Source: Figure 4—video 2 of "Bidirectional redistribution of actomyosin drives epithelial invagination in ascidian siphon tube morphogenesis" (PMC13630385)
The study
The authors ask how actomyosin contractility shapes the atrial siphon primordium, a patch of surface epithelium in the embryo's head, using staining of fixed embryos, myosin mutants, an optogenetic tool and a computer model.

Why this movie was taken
It is the light-exposed experimental group of the optogenetic test. The embryo expresses MLCP-BcLOV4 (PP1C::MYPT169::BcLOV4::mCherry::NES), a light-responsive fusion carrying myosin phosphatase subunits, designed to lower myosin activity under blue light. A 488 nm laser was applied to the region of interest for 1 h, in the 16–17 h post-fertilization window. A companion movie shows a control construct lacking BcLOV4 under the same light. Red is presumably the mCherry tag on the tool, so it reports where the tool is, not myosin itself. Single panel, live confocal, epithelium seen in side view. The printed clock runs from 0:00:00 to 1:09:50; there are only about 8 distinct images, so roughly 10 min apart if evenly spaced. Scale bar 10 µm.

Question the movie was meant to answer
During blue light exposure, what happens to the shape of the epithelium and its cells, and to the distribution of the red tool?

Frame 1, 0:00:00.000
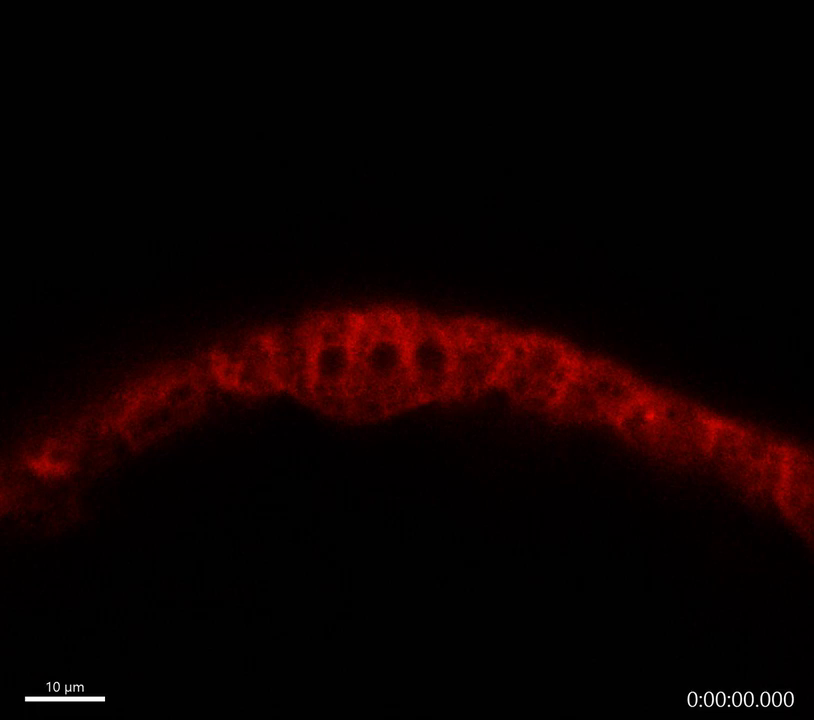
The atrial siphon primordium is a patch of single-layered surface epithelium that must fold inward to begin a tube. Its apical surfaces face outside the embryo and its basal surfaces face the interior. In folding epithelia generally, phosphorylated myosin light chain powers actomyosin contraction: apical tension narrows cell tops, while lateral tension can shorten cells and draw the sheet inward. The tool's phosphatase subunits should remove that phosphate. In other systems, blue light sends BcLOV4 from the cytosol to the plasma membrane, which here would bring the phosphatase close to cortical myosin. The experiment therefore asks whether the primordium can deform, or hold its shape, with less contractility.

At the start, the central cells are already tall, about 14 µm against roughly 8–9 µm in the flanks, and their basal side bulges inward while the apical surface remains convex, with no pit. The primordium is thus thickened but not apically invaginated. Three round voids in a row are probably nuclei, from which the export signal excludes the tool; smaller voids in the flanks may be vesicles or yolk. The tool is mostly cytoplasmic, with some brighter strips along probable cell borders, so some membrane association, or uneven expression between cells, cannot be ruled out. Myosin activity itself is not visible.

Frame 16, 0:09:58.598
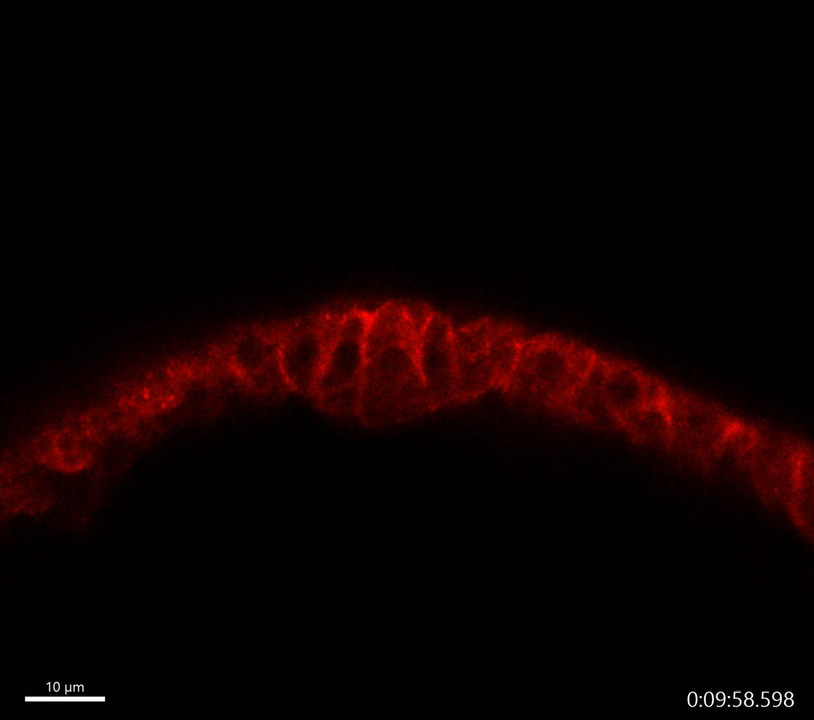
The tool has moved from the cytosol to the cell cortex, as expected if blue light exposes BcLOV4's membrane-binding surface. Sharp lateral borders now outline the tall central cells, with strong signal near their apical ends, while their basal cytoplasm is dimmer and the nuclei stay dark. In the companion control, whose tool lacks BcLOV4, no such borders sharpen under the same light, so focus alone is an unlikely cause. The phosphatase subunits should therefore now sit beside cortical actomyosin, able to dephosphorylate myosin along the lateral and apical cortex, though that activity is not shown. The same tool moves to the membrane of Ciona epidermal cells within 15 min of light (PMC10054466). Some flank cells also gain bright borders, so recruitment is not confined to the primordium.

The primordium has not begun to fold. It remains apically convex, with no pit, and its central cells measure about 15–16 µm, roughly 1 µm taller than at the start. The basal bulge is a little deeper and broader on one side. That could be slight further thickening, but the nuclei are arranged differently, so a slightly different optical section could explain it and part of the sharper outlines.

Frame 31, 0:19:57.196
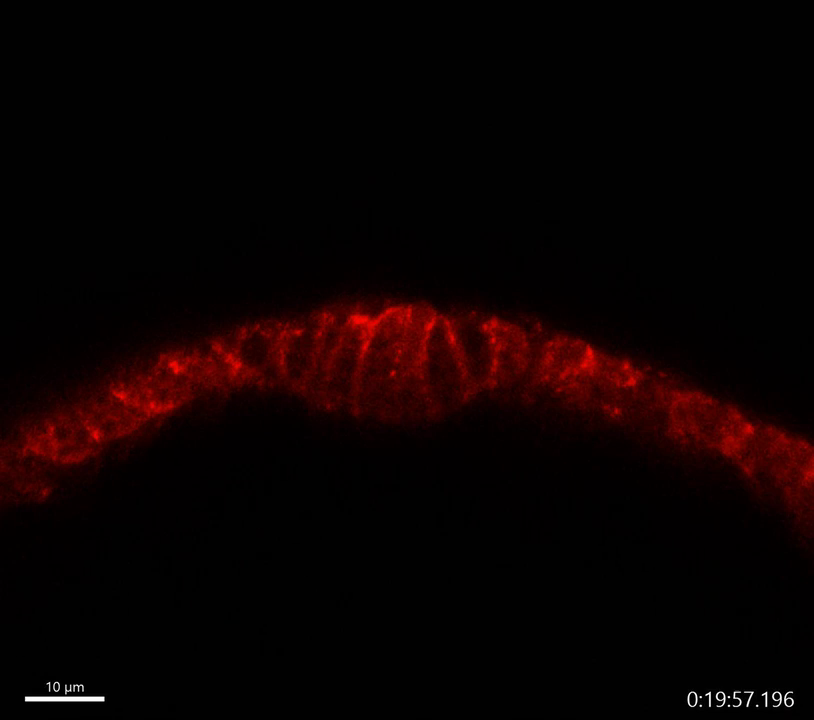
The primordium holds its shape despite about 20 minutes with the phosphatase tool at the cortex. The central cells remain tall, about 15 µm, beneath a convex apical surface with no pit. At least one is still wedge-shaped, about 7 µm across near its apex and 8–9 µm near its base, so any loss of contractility has not visibly released the narrowed cell tops. The basal bulge is still broad but now more symmetrical; without any loss of height this does not look like relaxation, and a different optical section through the dome is a likely cause.

The tool still outlines the lateral borders and apical corners of the central cells, consistent with sustained recruitment. In the flanks it now appears in patches and puncta, with fewer clear nuclear voids. BcLOV4 forms punctate hot spots at the membrane under light in other cells, probably by aggregating there (PMC9308134), and endocytosis is another possibility, but a shifted section could also explain part of this. One tall central cell is dark over most of its height, perhaps from low expression or an elongated nucleus.

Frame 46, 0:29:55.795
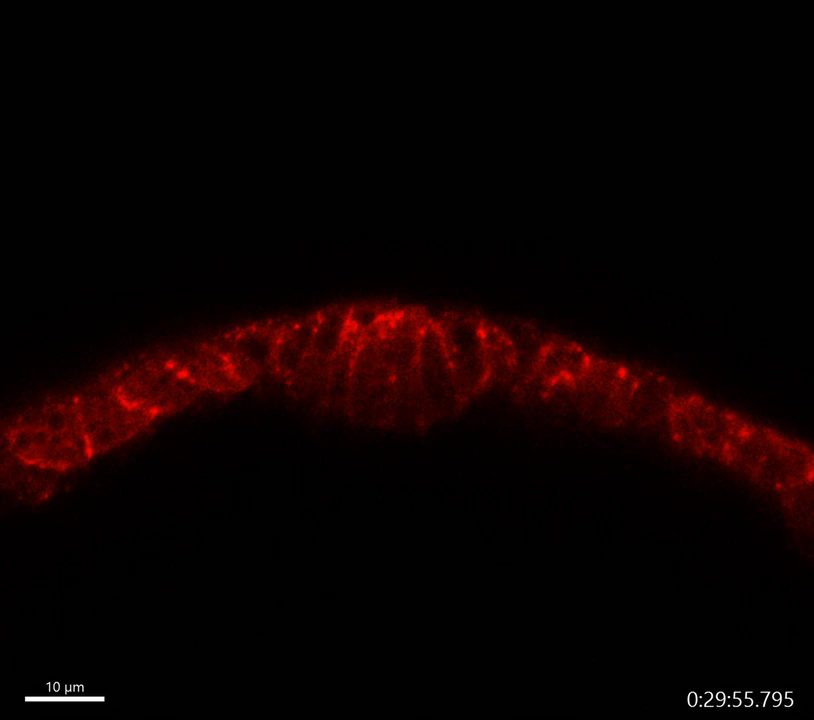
The primordium is still not folding inward after about 30 minutes of light. Its central cells stay tall, about 15–16 µm, beneath a convex apical surface with no pit. The basal bulge may be slightly deeper, but by less than a micrometre, too little to call elongation. In the companion control a dent of roughly 3 µm is already visible at this clock time, so the absence of any dent here fits weakened contractility, although the two embryos may differ slightly in age.

The tool is redistributing more than the tissue is. The broad wedge-shaped cell and its dark-centred neighbour can be recognised again. The border they share is fainter, but the other lateral outlines persist, more beaded than before, and bright patches have gathered beneath the apical surface of the broad cell and the cell beside it. Flank cells show about twice as many compact puncta as ten minutes earlier, along with short, bright border segments. Because some of the same cells are in view, a shifted section is a less complete explanation; membrane clustering or endocytosis of the tool is plausible. The wedge cell shows no sign of relaxing even with the phosphatase tool still along its borders.

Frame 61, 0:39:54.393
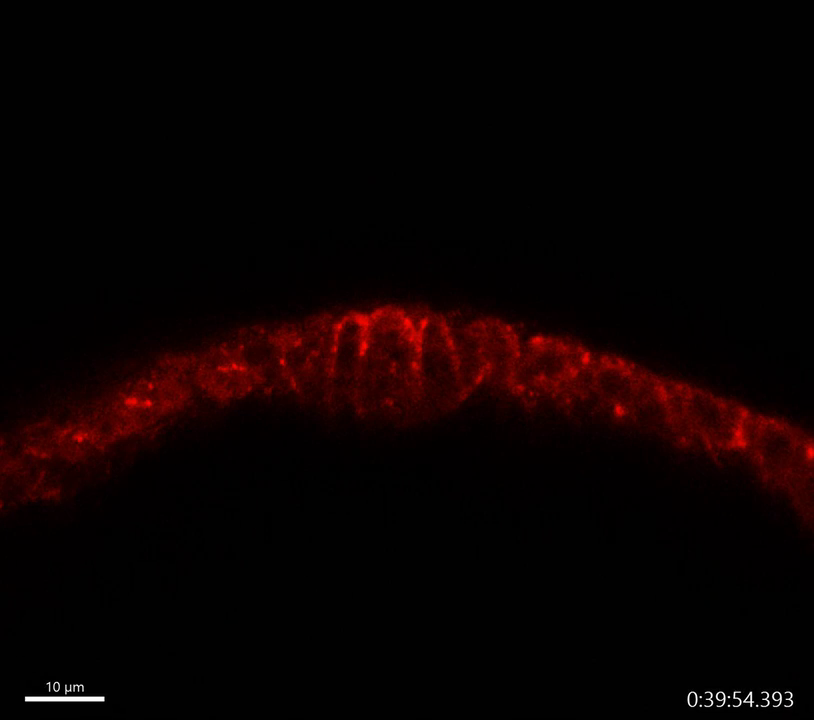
The primordium still does not fold inward after about 40 minutes of light. Its central cells remain tall, about 15 µm, beneath a convex apical surface with no pit. The basal bulge is about a micrometre shallower than before, within the variation between earlier frames, so it is not clear shortening.

The central cells keep the tool at their cortex, with strong lateral outlines and apical caps again around two dark-centred cells. The broad cell between them has a rounded, domed apex, but it is still a wedge: about 6 µm across near its apex and nearly 8 µm near its base. Its top is no wider than at 20 minutes, so the dome does not show apical relaxation, and a different section could round its outline.

The reappearance of these borders argues against the tool being progressively lost from the membrane. On one flank, the long basal and short lateral border segments have given way to diffuse signal with a few bright clusters; clustering or internalisation is possible, but the softer outlines there suggest a focus shift contributes.

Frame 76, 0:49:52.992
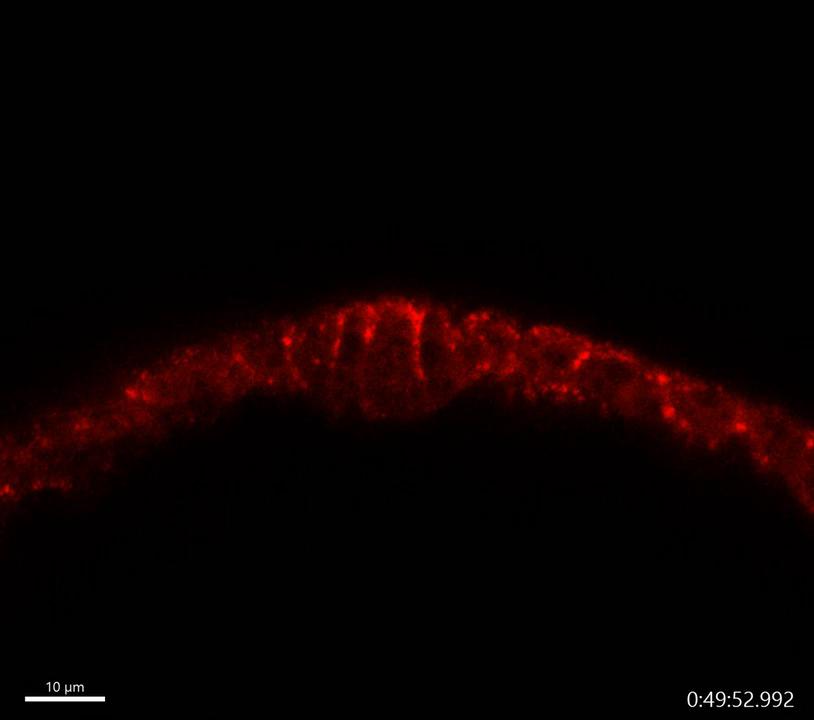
The primordium still holds its thickened, unfolded shape after about 50 minutes of light. Its central cells remain about 15 µm tall, with a basal bulge and a convex apical surface without a pit. The companion control, lit in the same way but with a tool that lacks BcLOV4, already has an apical pit nearly 6 µm deep at this clock time. The contrast supports folding being held back by too little contractility, though it rests on one embryo of each kind, and the control's surface was flatter from the start. The broad central cell is still narrower near its apex, about 6 µm, than near its base, about 8 µm.

The tool remains at the cortex, mainly along the apical side and the upper half to two-thirds of a few lateral borders. The oblique basal border and part of the outline around one dark-centred cell have faded, perhaps because the section moved. In one flank, a border-like strip has given way to a compact spot, and bright clusters now lie near apical and basal cell edges. Membrane clustering or endocytosis is plausible, but the frames cannot separate these from a focus shift.

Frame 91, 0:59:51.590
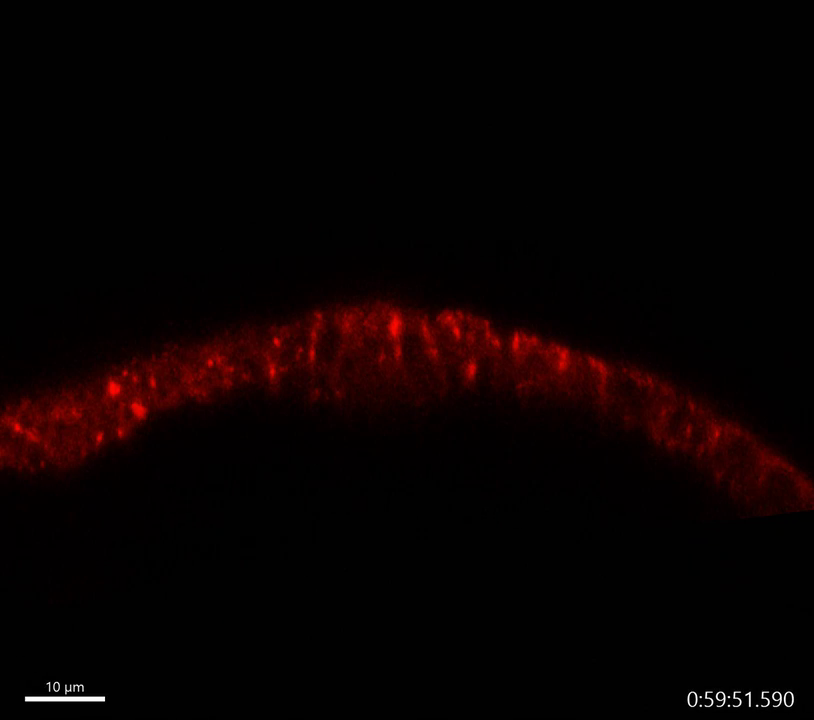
The primordium remains unfolded as the clock reaches the planned hour of light: its apical surface is still convex, with no pit. For the first time the central cells look shorter, about 13 µm against about 15 µm ten minutes earlier, though still clearly taller than the flanks. The apical surface has barely moved, and the basal bulge has become shallower, broader and less distinct. The cells may be shortening slightly, or their basal sides relaxing. However, the flanks also look thinner by up to a micrometre, and the whole epithelium is tilted by about 4° and hazier, so embryo movement or a changed section explains much of this at least as well.

The tool is still found along the central cells' borders, now as short segments mostly in their apical halves, so phosphatase recruitment probably persists there. The lower lateral borders are faint, though whether the tool has left them or they lie out of focus is unclear. Compact clusters mark one flank, while those in the other have given way to softer patches around dark voids. This opposite behaviour argues against a uniform build-up of internalised tool.

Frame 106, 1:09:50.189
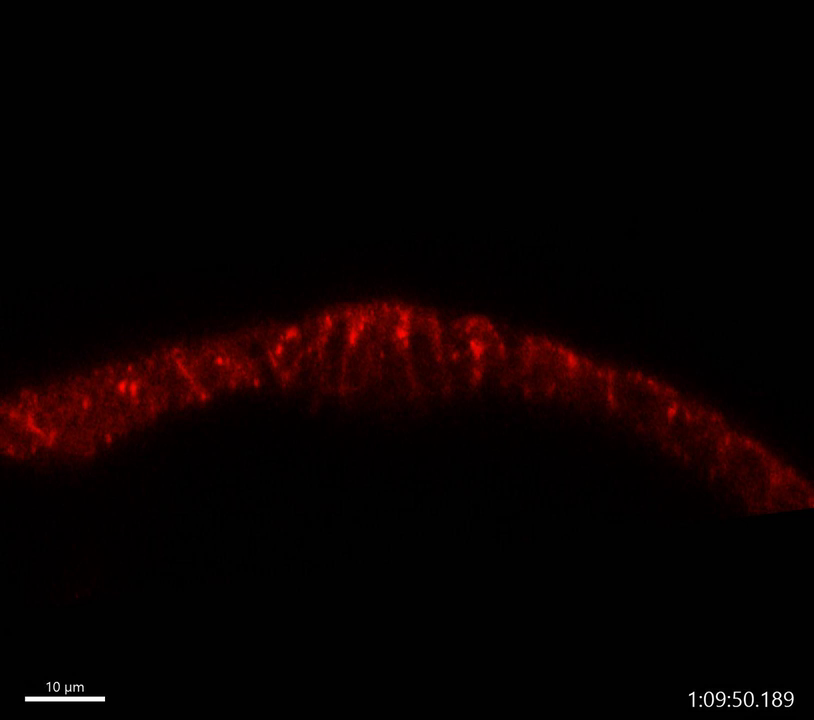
The primordium ends the movie thickened and unfolded, beneath a convex apical surface with no pit. Its central cells are about 13–14 µm tall, still 1–2 µm less than at 50 minutes, and the basal bulge remains shallow, so the flattening of the last frame has not reversed. It could be modest late shortening without folding, but the basal signal is weak and the epithelium still tilted, so a changed section is not excluded. A broad central cell is still a wedge, roughly 5 µm across near its apex and 9 µm near its base, while a cell at the primordium's edge tapers the opposite way. The sheet therefore keeps unequal cell ends despite prolonged phosphatase recruitment. The companion control keeps a pit at least 4 µm deep at this clock time, which supports weakened contractility holding back folding here.

The tool again traces lateral borders nearly to the base, strongest apically, so its earlier absence there was more likely out-of-focus than loss. In other cells BcLOV4 stays on the membrane for only about a minute after it reverts to its dark state (PMC9308134); its persistence suggests light was still on, or that some tool is retained. Compact clusters remain, without clear build-up.

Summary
The atrial siphon primordium is a thickened patch of surface epithelium that must fold inward, a process thought to depend on actomyosin tension. The tool carries myosin phosphatase subunits and, at the cortex under light, should dephosphorylate myosin and weaken that tension; in earlier work the same tool lowered phosphorylated myosin in these cells (PMC10054466). At 0:00 the tool is mostly cytoplasmic and excluded from the nuclei. The central cells are already tall (about 14–15 µm) beneath a convex apical surface, with a basal bulge. By 0:10 the tool outlines lateral borders and apical corners, and it stays at the cortex through 1:10, although individual borders fade and return, partly with focus. Compact clusters appear at 0:20, increase to 0:30, then vary without further build-up. The primordium stays about 15–16 µm thick through 0:50, without a pit, and at least one central cell keeps a narrow apex. At 1:00 and 1:10 it measures about 13–14 µm and its bulge is shallower. The flanks look slightly thinner too, and the tissue is tilted, so late shortening is possible but unproven.

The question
The movie answers the descriptive question well. The tool goes from cytoplasmic at 0:00 to cortical at 0:10 and remains along borders to 1:10, whereas the control tool without BcLOV4 stays diffuse. The epithelium shows no inward folding, no clear shortening to 0:50 and no apical widening. The control embryo does fold under the same light: its dent is about 3 µm deep by 0:30 and nearly 6 µm by 0:50. Light damage alone therefore does not explain the failure, and the contrast supports reduced contractility blocking invagination. It does not prove it: myosin activity is not shown, there is one embryo of each kind, and their starting shapes and sections differ. Heights plotted in the study's simulation movie fall from about 15 µm at 16 h to 13 µm at 17 h, so the late thinning here, if real, would mean shortening without folding. Small shape changes are hidden by shifting sections.

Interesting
1. Central cells keep unequal ends: a broad cell stays a wedge, with an apex of about 5–7 µm and a base of 8–9 µm (0:20, 0:40–0:50, 1:10), and an edge cell tapers the opposite way (1:10). Packing, adhesion, microtubules or residual myosin might maintain these shapes. Confidence is moderate, because oblique sections can mimic wedges. Test: three-dimensional membrane imaging, phospho-myosin staining, and apical laser cuts under light.

2. The tool is often strongest along apical and upper lateral borders (0:40–1:10). An apical bias is already present at 0:00 and in the control tool, so it does not require BcLOV4; more apical cytoplasm or weaker signal from deeper cell parts may produce it. If real, it would dephosphorylate some cortex more than the rest. Confidence is low for preferential recruitment. Test: normalise to a membrane marker and compare with BcLOV4–mCherry lacking the phosphatase.

3. Flank cells also gain bright borders and compact clusters, suggesting light reaches beyond the primordium. The control stays almost free of clusters, so they probably depend on BcLOV4, which forms membrane hot spots in other cells (PMC9308134); internalisation is also possible. Wider relaxation could alter tension around the patch. Confidence is moderate for clusters, low for cause. Test: map illumination, co-image endosome markers, and follow reversal in darkness.

